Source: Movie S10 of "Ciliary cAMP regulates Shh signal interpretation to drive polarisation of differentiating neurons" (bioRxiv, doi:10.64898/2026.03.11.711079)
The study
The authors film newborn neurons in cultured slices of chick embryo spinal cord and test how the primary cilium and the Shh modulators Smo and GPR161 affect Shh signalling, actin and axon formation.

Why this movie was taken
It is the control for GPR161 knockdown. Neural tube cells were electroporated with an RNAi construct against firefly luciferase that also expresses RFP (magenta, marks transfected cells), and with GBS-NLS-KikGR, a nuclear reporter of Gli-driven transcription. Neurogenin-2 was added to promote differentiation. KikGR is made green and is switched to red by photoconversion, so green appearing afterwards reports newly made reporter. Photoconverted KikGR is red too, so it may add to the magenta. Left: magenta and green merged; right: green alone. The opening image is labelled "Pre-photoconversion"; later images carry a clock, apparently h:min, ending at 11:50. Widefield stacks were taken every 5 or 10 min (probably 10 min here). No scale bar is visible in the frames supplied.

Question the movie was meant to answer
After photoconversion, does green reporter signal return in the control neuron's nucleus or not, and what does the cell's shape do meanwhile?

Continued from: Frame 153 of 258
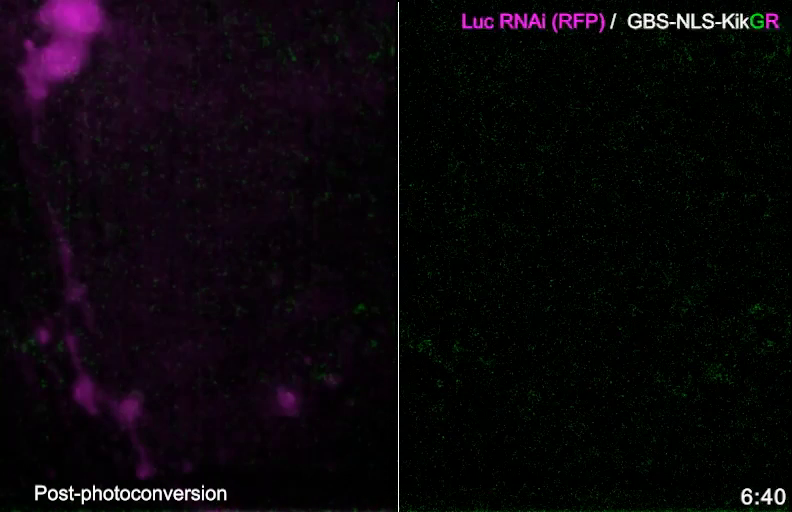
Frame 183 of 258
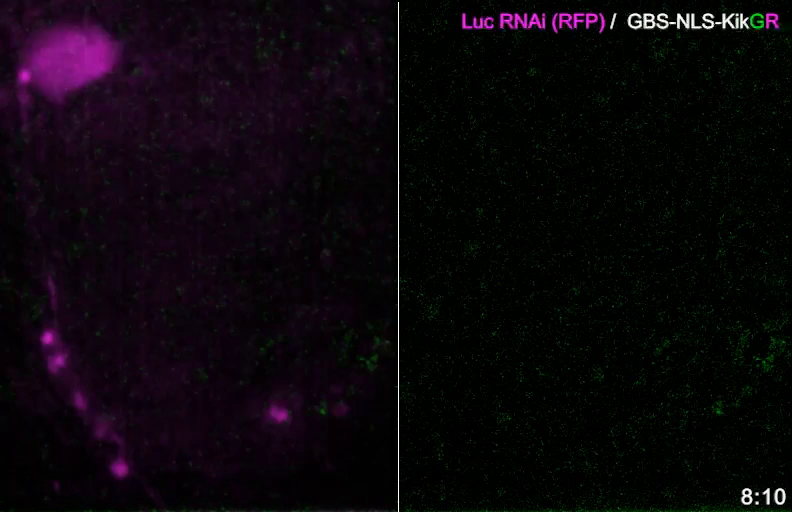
The neuron nearly pinches its cell body in two along the axon's line, then gathers it into one compact oval. After stretching at 6:50, the body develops a waist at 7:10, and by 7:20 a round piece sits apart at the axon base. At 7:40 the body arches sideways, with a narrow arm reaching back to that piece. By 8:10 the piece is gone, leaving a bright bead and a faint thread toward the axon. Cortical contraction probably squeezed cytoplasm through a thin neck and the body then took most of it back, though shedding or defocus remains possible.

The axon reaches the field edge at 7:10 and 7:20, so the bulb at 6:40 was probably not a retracted tip. By 8:10 its base is faint and its distal shaft strongly beaded. Redistribution of cytoplasm could explain this, but early axon stress cannot be excluded.

The whole body is in view again at 8:10 with no nuclear KikGR return, making it less likely that cropping hid a bright nucleus. The weak patch far from it probably belongs to neighbours.

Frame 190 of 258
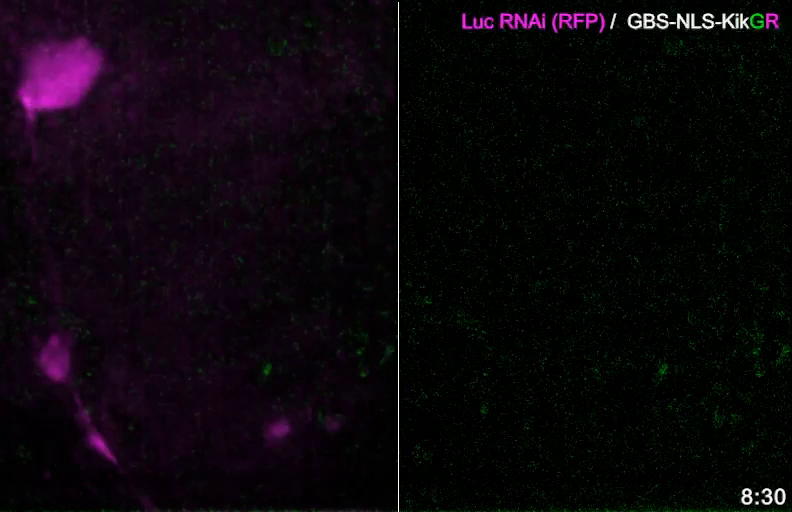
The neuron draws its cell body back onto its axon base. The oval body tilts toward the bright bead at 8:20 and merges with it into a pointed corner, and by 8:30 the body is compact and angular, tapering into the axon. The bead was therefore probably a swelling at the axon's root, which argues against shedding. Cortical contraction could drive this, though rotation may contribute; the body's shift along the axon line is mostly drift shared with the separate RFP-positive piece.

The axon also reverses its beading. Two neighbouring beads give way to one elongated thickening and then a rounded swelling at nearly the same place, while the finer beads beyond are replaced by a smooth shaft with a spindle-shaped widening. Cytoplasm or membrane is probably being redistributed. This recovery weakens my 8:10 concern about axon stress, although the faint shaft between base and swelling remains hard to trace.

The neuron shows no nuclear KikGR return by 8:30; the small KikGR spots lie well away from its body.

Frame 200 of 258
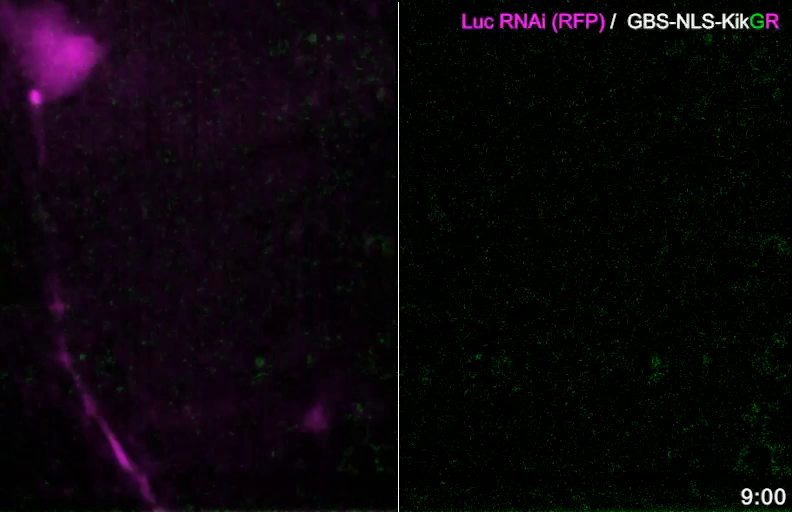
The neuron reshapes its cell body while its axon evens out. The angular body slants and meets the axon through a splayed base at 8:40, then compacts to an oval at 8:50. By 9:00 it is broader and less sharply bounded, with diffuse RFP fanning from its rear side to the field edge. This could be a thin rear protrusion, but a haze was already forming there at 8:50, so defocus or another RFP-positive cell entering view is also possible.

The bright bead reappears at the axon root at 8:50 and becomes compact by 9:00, supporting my view that it is a recurring local swelling, not a shed fragment. The proximal shaft becomes traceable in faint stretches from 8:40, again favouring an intact axon. The large rounded swelling farther out slims into a slender, nearly smooth shaft, while a smaller bead stays almost in place, fitting redistribution of cytoplasm or membrane rather than a wave.

The neuron shows no nuclear KikGR return by 9:00; diffuse patches beyond the axon are not in its body.

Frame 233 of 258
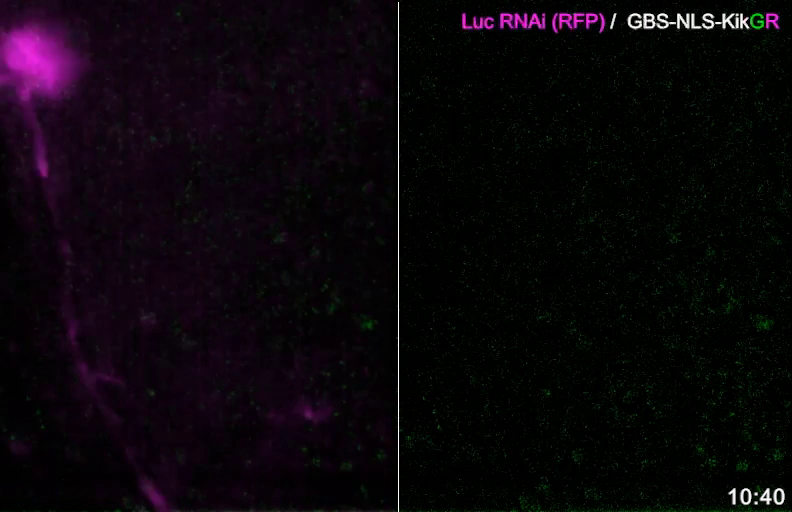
The neuron rounds up and brings its cell body back into line with its axon. The body first slants into an oblique oval at 9:30, then rounds by 10:20 and sits almost over the axon root at 10:40, probably through cortical contraction, though rotation may contribute. The rear haze is gone by 9:30, so it was not a lasting protrusion.

The bead at the axon root dims and merges into a taper by 9:50 as the proximal shaft thickens, which suggests that cytoplasm or membrane moves from the root into the axon. The shaft bends sharply at 9:50-10:00, then straightens and carries a spindle-shaped swelling near the former bend by 10:40. Slack taken up as the body realigns could explain this. The shaft is now traceable to the distal axon, which bears a fine forked side projection, perhaps filopodial or a crossing process.

The neuron shows no nuclear KikGR return by 10:40. A patch at 10:20 lies well away from its body and does not persist.

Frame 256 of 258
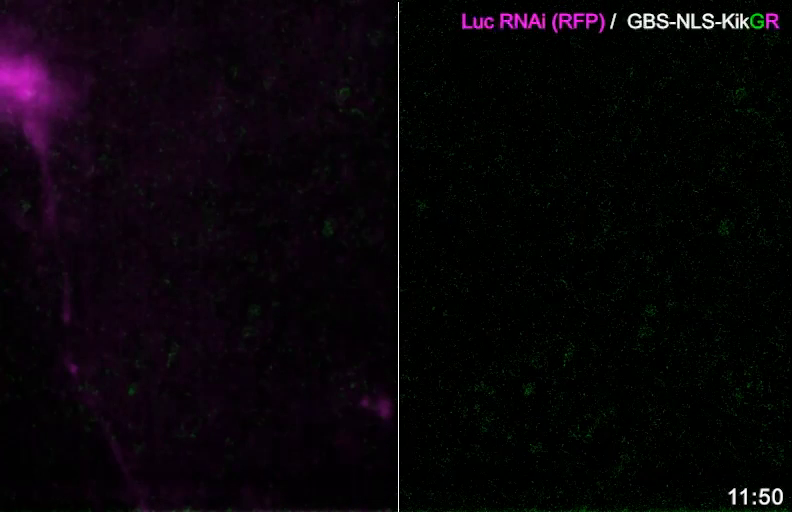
The neuron loses the spindle-shaped swelling on its proximal axon and then widens the axon's base. The swelling curves and thickens at 11:00, shortens by 11:10 and is smoothed away by 11:30, when this stretch holds about half the RFP it had at 11:00. By 11:50 the cell body narrows into a broad cone and the stretch is bright again close to the body. This reverses the apparent gain by the axon seen around 9:50, so body and axon may exchange contents both ways, but flow is a guess: the body also drops toward the axon and its outline blurs over this hour. Farther out, beads come and go on a thin shaft. The gap beside the bead at 11:50 resembles earlier ones that refilled, so severing is not shown. The forked side projection shrinks at 10:50 and is gone by 11:00, favouring a filopodium, though focus could contribute.

The neuron shows no nuclear KikGR return by 11:50, although part of its body is outside the field and out of focus. Faint patches among the neighbours suggest weak signal is still detectable. With GPR161 not targeted, persistent absence while the axon is maintained fits the switch to Gli-independent Shh signalling described in newborn chick neurons (PMC7252506), but cannot exclude synthesis below detection.

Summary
In other work, Shh, Smo and GPR161 at the primary cilium set PKA activity and so Gli-driven transcription. Newborn chick neurons lose Gli reporter activity as they detach, then rebuild a cilium holding both Smo and GPR161 and need Smo, without Gli, to keep their axon (PMC7252506). Luciferase RNAi should leave this switch intact. The neuron starts with nuclear KikGR, a stable record of earlier Gli output. It loses that signal in one step together with two neighbours, most likely through conversion with the old label left on, and shows no lasting recovery by 11:50.

The neuron already has an axon ending in a growth cone. The tip advances (to 1:10), collapses and re-forms (1:20-2:00), forks (3:20) and extends a sideways arm (3:20-3:50). The arm lasts to 4:30 while the fork spreads and moves on, and is out of sight at 4:40. The axon tip starts to leave the field at 4:40-4:50, so later tip growth is mostly unseen. The shaft persists to the end, with swellings that form and smooth away.

The cell body keeps changing shape. It pulls back from the axon base (5:30), stretches into two lobes (6:40), nearly pinches in two (7:20), regathers (8:10) and ends as a cone tapering into the axon. Actomyosin contraction probably drives this, but actin and myosin are not labelled.

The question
Nuclear KikGR does not return in a lasting way in the control neuron, while its axon persists and its cell body and growth cone remodel repeatedly. Frame 1 shows the nucleus positive; 2:00, 5:30, 6:40 and 11:50 show no recovered nucleus. Brief patches appear over or at the edge of the body at 0:50, 2:30-2:40, 3:40 and 4:00-4:40. The strongest, at 2:40, reaches about a third of the original brightness and is gone 10 min later, as KikGR-positive neighbours move past. There is no upward trend, and after about 6:40 the body stays at background.

The movie answers the visible result clearly, and the biology partly. Low Gli output is the simplest reading. In the study's companion GPR161-knockdown movie, signal returns by about 2:40 and keeps rising to 14:20, so the assay can detect recovery, although the two movies may be displayed differently. Synthesis below detection remains possible, focus varies, and the body is partly cropped at 6:40 and 11:50. One neuron per condition shows the contrast expected if GPR161 holds Gli output down, but cannot establish it.

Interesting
1. The cell body withdraws from its axon base and regathers (5:30, 6:40-8:10) without visible loss of the axon. This could be contraction that moves the nucleus or detaches the body from surrounding tissue. I am moderately sure the shape changes are real, less sure of the cause. Nuclear and myosin reporters, with confocal stacks and mild myosin inhibition, would test it.

2. Axon swellings appear and smooth away within 10-30 min from 0:20 onward, and the axon base thickens and thins, suggesting exchange of contents with the cell body. I am fairly sure swellings are transient but unsure that material flows; stress or focus could contribute. Faster imaging of membrane, actin and microtubules, plus local photoactivation of a cytoplasmic marker, would help.

3. The growth cone holds a sideways arm for about an hour (3:20-4:30) while the fork beside it spreads forward, and only the forward part is seen at 4:40. This suggests that branches compete before a direction is fixed. Confidence is moderate, because the arm may have left focus. Microtubule-tip and actin reporters could show whether lost arms lack stable microtubules.

